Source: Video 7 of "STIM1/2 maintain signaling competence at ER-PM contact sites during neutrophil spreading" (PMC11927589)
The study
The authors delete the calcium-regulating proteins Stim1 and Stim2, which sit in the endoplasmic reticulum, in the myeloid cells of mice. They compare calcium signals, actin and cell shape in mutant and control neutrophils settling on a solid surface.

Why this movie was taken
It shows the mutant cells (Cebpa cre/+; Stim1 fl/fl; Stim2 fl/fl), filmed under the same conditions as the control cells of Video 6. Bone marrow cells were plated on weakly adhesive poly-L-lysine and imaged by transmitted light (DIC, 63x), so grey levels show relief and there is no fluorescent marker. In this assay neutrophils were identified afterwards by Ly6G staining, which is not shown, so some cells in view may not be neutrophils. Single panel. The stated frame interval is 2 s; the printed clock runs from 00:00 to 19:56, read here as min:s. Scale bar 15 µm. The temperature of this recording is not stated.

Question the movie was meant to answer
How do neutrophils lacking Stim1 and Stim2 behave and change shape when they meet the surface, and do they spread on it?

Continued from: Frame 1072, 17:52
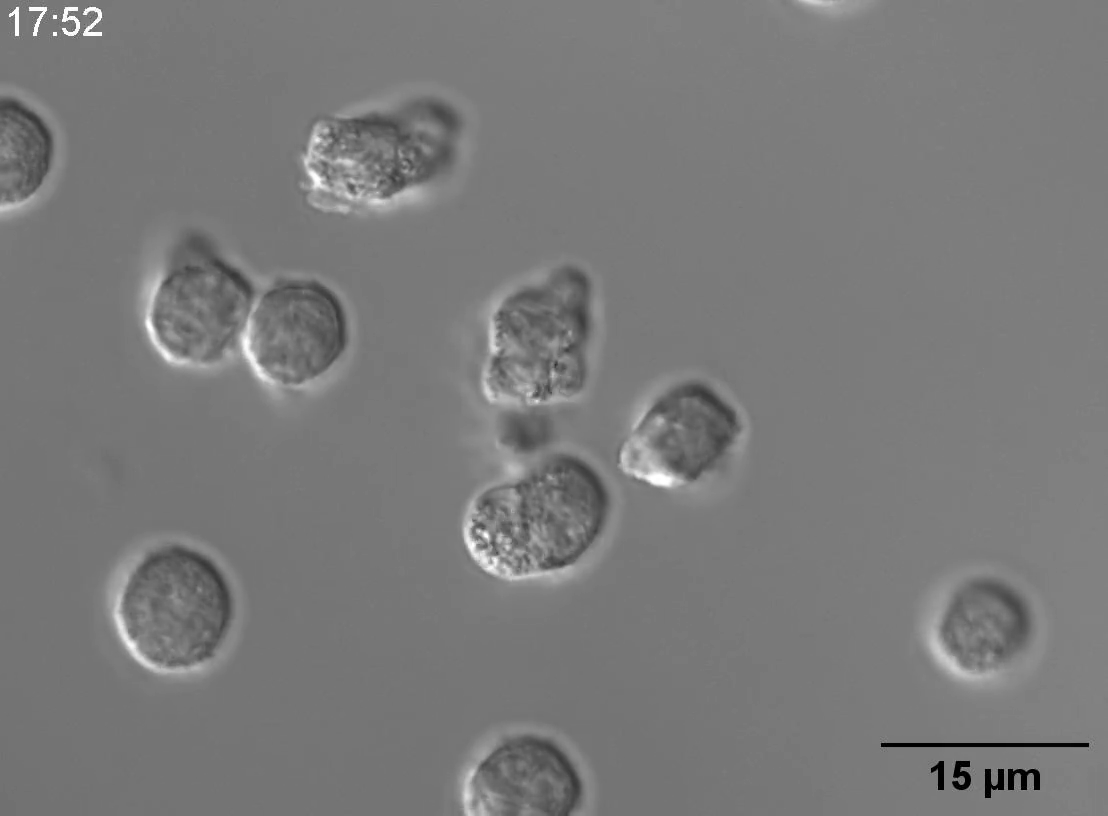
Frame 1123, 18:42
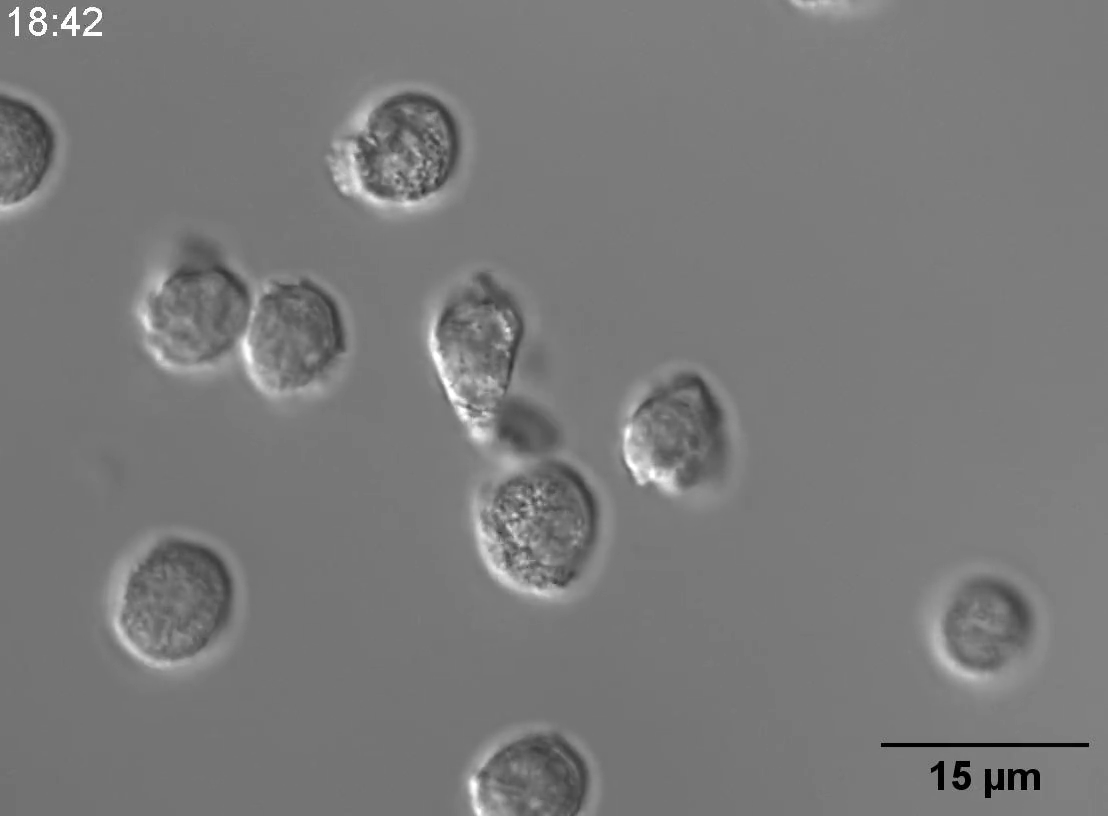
The mutant cells still redirect their contractile and protrusive activity without visibly spreading. The granule-rich cell nearer the first cell becomes compact, balloons a thin-walled, clear bleb opposite the first cell at 18:08, and loses it as another appears toward the small body at 18:16. By 18:34 a granular lobe covers the small body. The cell then pulls toward the first cell by about 2.5 µm, about 2 µm of it between 18:40 and 18:42, as the lobe gives way to a tapered end still touching the small body. So sudden a change suggests that part of an attachment under tension let go, with recoil and pivoting, rather than migration. Its partner loses its cleft and rounds up.

In the rough cell, granular cytoplasm fills the smooth lobe while the ragged end shrinks to a tuft. The lobe edge hardly advances, so rear contraction probably drives this polarised redistribution, although tilting could contribute.

From about 18:16, the previously smooth first cell and its neighbour develop small points and ragged edges, probably local actin protrusions. The first cell remains about 7–8 µm wide, and no flat lamella appears.

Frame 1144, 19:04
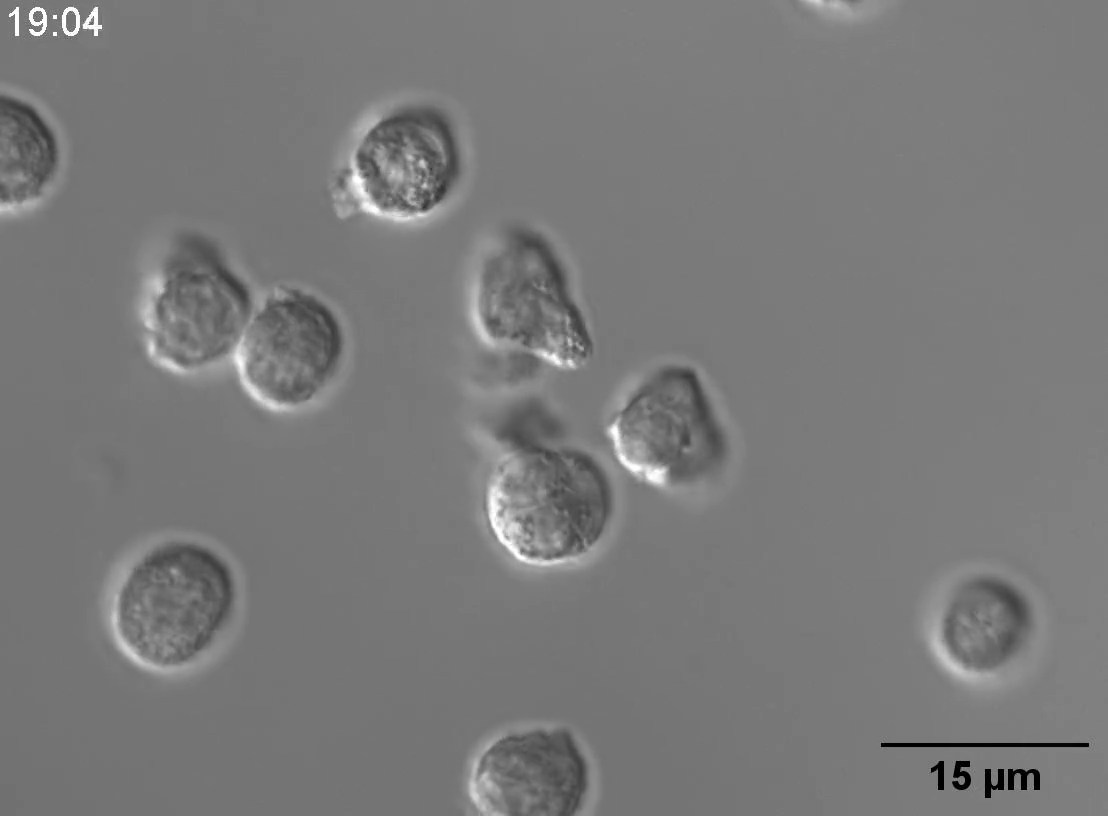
The granule-rich cell nearer the first cell starts what looks like bleb-led movement, then abruptly loses its hold. A clear bleb opposite the small body appears by 18:52 and extends by 18:56, with granules behind an arc and the tapered end still tethered near the small body. Between 18:58 and 19:00 the tether lets go in a single step. By 19:04 the body has been carried about 5 µm and its tail has swung toward the oval cell. That is nearly 1 µm per second, several times faster than neutrophils usually crawl, so recoil and pivoting, perhaps with flow, account for most of the displacement. Contraction against the tether may have stored the tension, but sustained bleb-based migration is not shown. From 19:02 a faint, out-of-focus patch lies beside the tail, possibly a lower part of the cell still near the substrate.

Its partner raises a clear bleb toward the oval cell at 18:56. Granules have partly entered it by 19:04, and the cell shifts 1–2 µm toward the small body.

The rough cell's tuft stands out as a thin, translucent flap beyond the body by 19:00–19:04. The first cell smooths, and the oval cell sharpens into a point. These changes still produce no flat lamella in view.

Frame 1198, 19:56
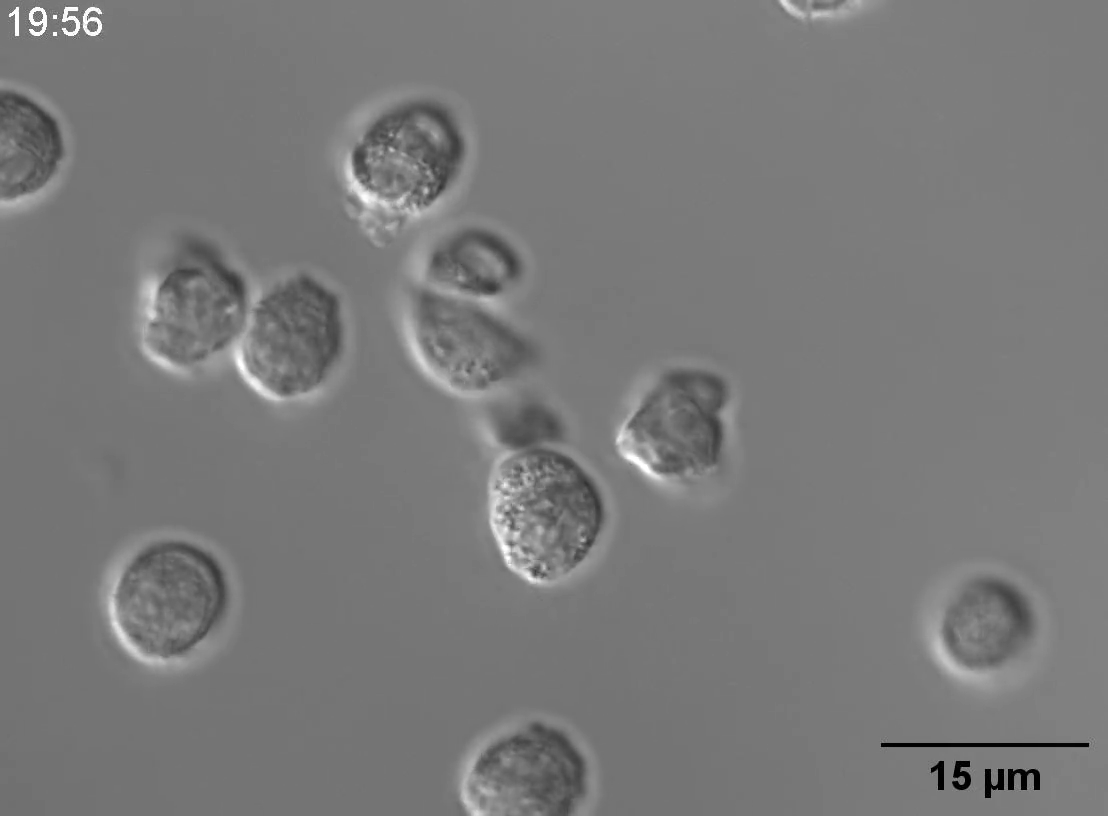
The granule-rich cell nearer the first cell probably moves much of its volume through a narrow waist into a new lobe. The faint patch beside its tail sharpens into a round, granular body about 5–6 µm wide by 19:30. Between 19:30 and 19:40 this enlarges to about 9 by 6 µm as the original body shrinks to about 6 µm. That reciprocal change fits contractile pressure driving cytoplasm across a neck. The patch appeared in place, without the drifting, tightening ring that marked every arriving cell, which argues against a newcomer, but tilting remains possible. By 19:56 a sharp boundary separates the two parts; whether they remain connected is unclear.

Its partner gathers granules toward the small body by 19:40, then elongates as they spread through it. The rough cell's translucent tuft lengthens into a ragged cluster of beads about 1 µm wide, which could be small blebs or a retraction remnant. The oval cell raises a rounded lobe, and the first cell becomes scalloped, probably through local actin activity.

By the movie's end, these Stim1/2-deficient cells deform actively, and most remain roughly 7–10 µm across with no flat lamella in view. The plane of focus lies above the substrate, however, so thin contact growth beneath the bodies could be missed. Poor spreading fits impaired calcium entry, but attributing it to Stim loss requires the control and Ly6G data.

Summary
Neutrophils flatten when adhesion and actin assembly push the membrane outward along a surface. In other work, Stim1 senses emptied calcium stores and opens Orai1, and neutrophils need both to activate the integrin CD11a after some stimuli but not others (PMC12849750). Here, cells lacking Stim1 and Stim2 sink onto bare poly-L-lysine and are held within seconds (first cell 00:04–00:20), so charge-based capture works without the sensors. The smooth cells then stay compact: the first is 7–8 µm wide to 19:56, with small, transient bumps, points and lobes. The oval cell keeps a low tail (about 08:00–15:30) and forms ragged edges and points. Granule-rich cells bleb repeatedly, clearly by 06:34: a clear lobe swells, granules fill it, and another forms elsewhere. Cortical contraction probably drives this. Blebbing gives little travel; the larger shifts come as steps of seconds (07:50, 11:26, 13:38, 15:42, 19:00), as expected of cells pivoting on or losing a small attachment. Active shape change therefore persists without Stim1/2, but no flat lamella is seen.

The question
The movie answers this partly. These mutant cells attach, remodel their surfaces and bleb, but their bodies do not visibly widen; 05:32, 10:56, 14:56 and 19:56 show rounded or lobed cells, mostly 7–10 µm across. The substrate is in focus only until 05:48. Two upward refocuses, at 05:48–05:52 and 05:58, put it out of view for the rest of the movie, so the absence of a skirt is well supported only for the first five to six minutes.

The study's other movies sharpen the comparison. In the control of Video 6, one cell flattens into a skirt about 13 µm wide within about a minute of landing, yet most control cells there also stay round, so these two fields alone are weak evidence. Membrane-labelled contact imaging is clearer: two control cells in Video 8 reach about 145–165 µm² within a minute or so of first appearing, whereas two mutant cells in Video 9 grow slowly to about 100–110 µm² over five to fifteen minutes. In Video 11 a mutant cell still elongates with a front and a tail. Together these suggest that Stim loss slows and reduces spreading rather than abolishing it, and that transmitted light from above can miss slow contact growth. These are few cells, and Ly6G is not shown, so which cells here are neutrophils remains unconfirmed.

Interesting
1. Granule-rich cells bleb vigorously while smooth cells stay quieter (11:16–19:56). They could be another myeloid type, such as eosinophils, or neutrophils in a different state. The difference is clear; its cause is not. Ly6G and Siglec-F staining of the same field, with a viability dye, would test this.

2. Blebs 2–3 µm deep form and refill within seconds in mutant cells (11:04–11:08, 11:40). In a carcinoma line, calcium entry through STIM–Orai feeds bleb expansion, and blocking it shrinks blebs (PMC7817837). If these cells truly lack both sensors, their blebs need another calcium source or little calcium. I am confident of the blebbing, but not of its cause, and Cre may not have acted in every cell type present. Calcium imaging with genotyping of single cells, and myosin or ROCK inhibition, would separate these.

3. One granule-rich cell swings about 2 µm toward the oval cell three times, from nearly the same position (11:26, 13:38, 15:42). This could be repeated tipping over one small anchor as its blebs shift its weight, or tugs from a contact; I favour the anchor, with moderate confidence. Contact imaging of the adhesion site during blebbing would test whether mutant cells hold on by unusually small patches.

